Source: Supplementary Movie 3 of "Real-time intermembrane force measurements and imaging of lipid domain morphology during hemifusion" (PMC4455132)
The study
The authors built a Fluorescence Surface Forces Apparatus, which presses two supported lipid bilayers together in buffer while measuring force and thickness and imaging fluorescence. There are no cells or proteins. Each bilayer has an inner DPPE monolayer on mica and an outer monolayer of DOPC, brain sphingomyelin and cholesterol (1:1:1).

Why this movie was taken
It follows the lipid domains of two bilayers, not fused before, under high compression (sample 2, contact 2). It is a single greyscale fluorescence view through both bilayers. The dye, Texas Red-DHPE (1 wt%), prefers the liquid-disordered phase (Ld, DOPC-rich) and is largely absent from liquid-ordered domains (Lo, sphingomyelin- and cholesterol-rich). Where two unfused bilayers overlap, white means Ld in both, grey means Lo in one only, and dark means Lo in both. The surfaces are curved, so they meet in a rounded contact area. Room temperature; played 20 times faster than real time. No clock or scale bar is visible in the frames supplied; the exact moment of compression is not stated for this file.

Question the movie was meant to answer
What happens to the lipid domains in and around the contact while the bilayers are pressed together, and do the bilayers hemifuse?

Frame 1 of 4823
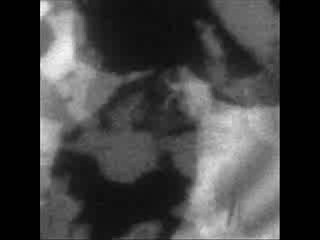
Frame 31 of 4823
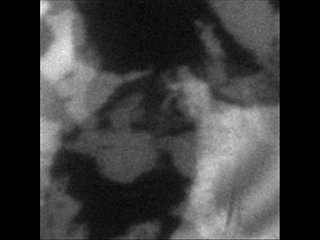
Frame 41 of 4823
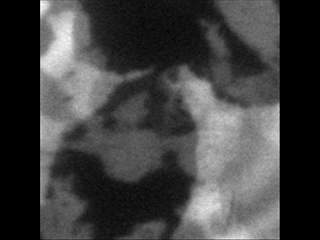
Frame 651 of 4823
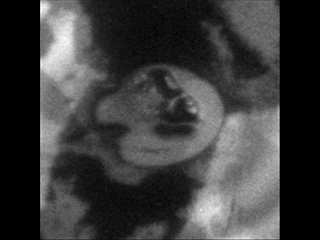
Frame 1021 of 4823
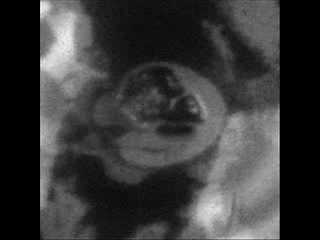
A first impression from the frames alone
Spots locally brighter than the Ld/Ld crescent may hold extra lipid or trapped water. Seen: in frames 276-651 the compact spots beside the triangle look brighter than the adjacent crescent, which is the brightest broad area in the contact. Two flat Ld monolayers should set the ceiling for signal, so these spots are not explained by the three brightness levels. At least one occupies a place where a dim island survives much later. Inference: they may be folded or budded outer-monolayer lipid, lipid piled up by displacement, or a trapped water pocket that changes the optical field near the surface. This would explain why the islands never drain: they are structures, not flat patches of Ld.

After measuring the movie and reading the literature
Bright spots real; extra lipid not shown
Bright dots beside a dark patch between two pressed lipid membranes are real, but as displayed they are no brighter than the brightest double-fluid lipid nearby, and whether blur hides a true excess of lipid cannot be settled from this movie.

What cannot be tested comes first. Whether the spots hold folded lipid or water needs raw camera data with known blur, thickness at the spot, a water dye, or bleaching; none is available. A partial test of hidden excess, deconvolution, came out mixed.

When the two membranes meet, fluid lipid facing fluid lipid makes a bright crescent beside a dark triangle of ordered lipid. Two spots and an arch on the triangle's flank persist in averages from frames 145 to 690, with no saturation to speak of and under half a pixel of drift. The main spot is 13-19% above the mean crescent in 4 of 4 windows. As displayed it exceeds the brightest crescent point beyond error in 0 of 5 windows (nominally in 2), and the other three features fall below it in all five. Bright lipid outside the contact is brighter still. So the three brightness levels are not broken on the screen.

Blur weakens that answer. Small patches lose peak height, and the sharpest edges allow a blur of up to about 2 pixels. Corrected at 1 pixel the main spot is like a flat patch; at 1.5 it is modestly brighter; at 2 it is clearly brighter (240-247 against 178-195 for synthetic flat patches). Summed signal rises 2% at the main spot but 16% at the second, 27% at the apex and 10% at the limb, while the wide region only loses signal. That could be fluid lipid replacing ordered lipid in one leaflet, or real gathering.

What is seen for the main spot is isolation. A valley beside it deepens and widens into the dark region; that region's bright edge moves outward and leaves the spot behind. The edge itself exceeds its crescent by more than the spot does. The paper calls such a rim Ld, arguing from undeformed fringes in another contact. That the dark region is hemifused follows the paper's reading and is not measured here.

"Never drain" is too strong: contrast falls from 39 to 11 at the main spot and vanishes at the apex. Loss of dye by drainage or by bleaching of an isolated patch was not separated.

I put 55% on ordinary stranded double-fluid patches and 22% on locally extra lipid. This is one contact in one movie; Movie 2 shows no such spots in its 8 minutes, though Fig. 5 shows unremarked remnants later in that contact. The nearest paper is the source itself; what remains new is one measured example.

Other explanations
Extra outer lipid, as a fold, bud, pile-up or enriched rim-like edge (about 22%). For: blur-corrected excess at sigma 1.5-2 px; +10 to +27% in three small boxes; long survival. Against: main spot sum +2%, wide box falling; no excess at sigma 1 px. The authors' undeformed fringes concern the rim of another contact and do not test the spots.

Optical or interference effect (about 10%). For: Newton's rings and uneven Ld brightness in this contact. Against: features are finer than the rings and sit on domain edges.

Trapped water (about 8%). For: would keep leaflets apart and slow local loss. Against: nothing needs it; no test available.

Sharpening or codec effect (about 3%). For: compressed movie. Against: other dark borders show little overshoot.

Remaining 2%: unlisted causes. Texas Red self-quenching at percent levels limits dye counting under every rival.

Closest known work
PMC4455132 (source, opened) is the nearest. Same: Ld/Ld contact, dark hemifused area, bright Ld rim, and remnants visible in Fig. 5. Different: compact spots at a domain edge and their slow fade are not described or measured. PMC9986866 (opened, passages): Texas Red self-quenching in supported bilayers; a limit on reading intensity, not the same phenomenon. PMC8203622 and PMC4814778: search listings only, not opened. Nine searches found no paper on Ld islands left behind a hemifusion front. Left as new: one measured example of spot isolation and slow fade.

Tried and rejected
My first draft said that nothing shows extra lipid; the blur test and the three rising boxes went against it, so the verdict is now "cannot tell". The first edge-width attempt picked up the black frame border and its deconvolution crashed; redone on interior edges. Domain borders may be naturally soft, so 2 px is an upper bound on blur. Deconvolution at sigma 2.5 px (the 2nd-percentile edge) gives still higher spots (284-299) but exceeds that bound and rings strongly. Saturation, drift and blackout excluded. Ratios after frame 2000 discarded because the outside dark background rises; local contrast used. Movie 2 rim was 92 vs 105 for its earlier core, i.e. no excess over the earlier core, but brightness flickers. Outside left maximum falls 5% by frame 3850, so general bleaching is small, but the right outside area falls from about 148 to 99 by 2400-2480 before partly recovering, so dimming is not confined to the contact. No micrometre or minute values are claimed.

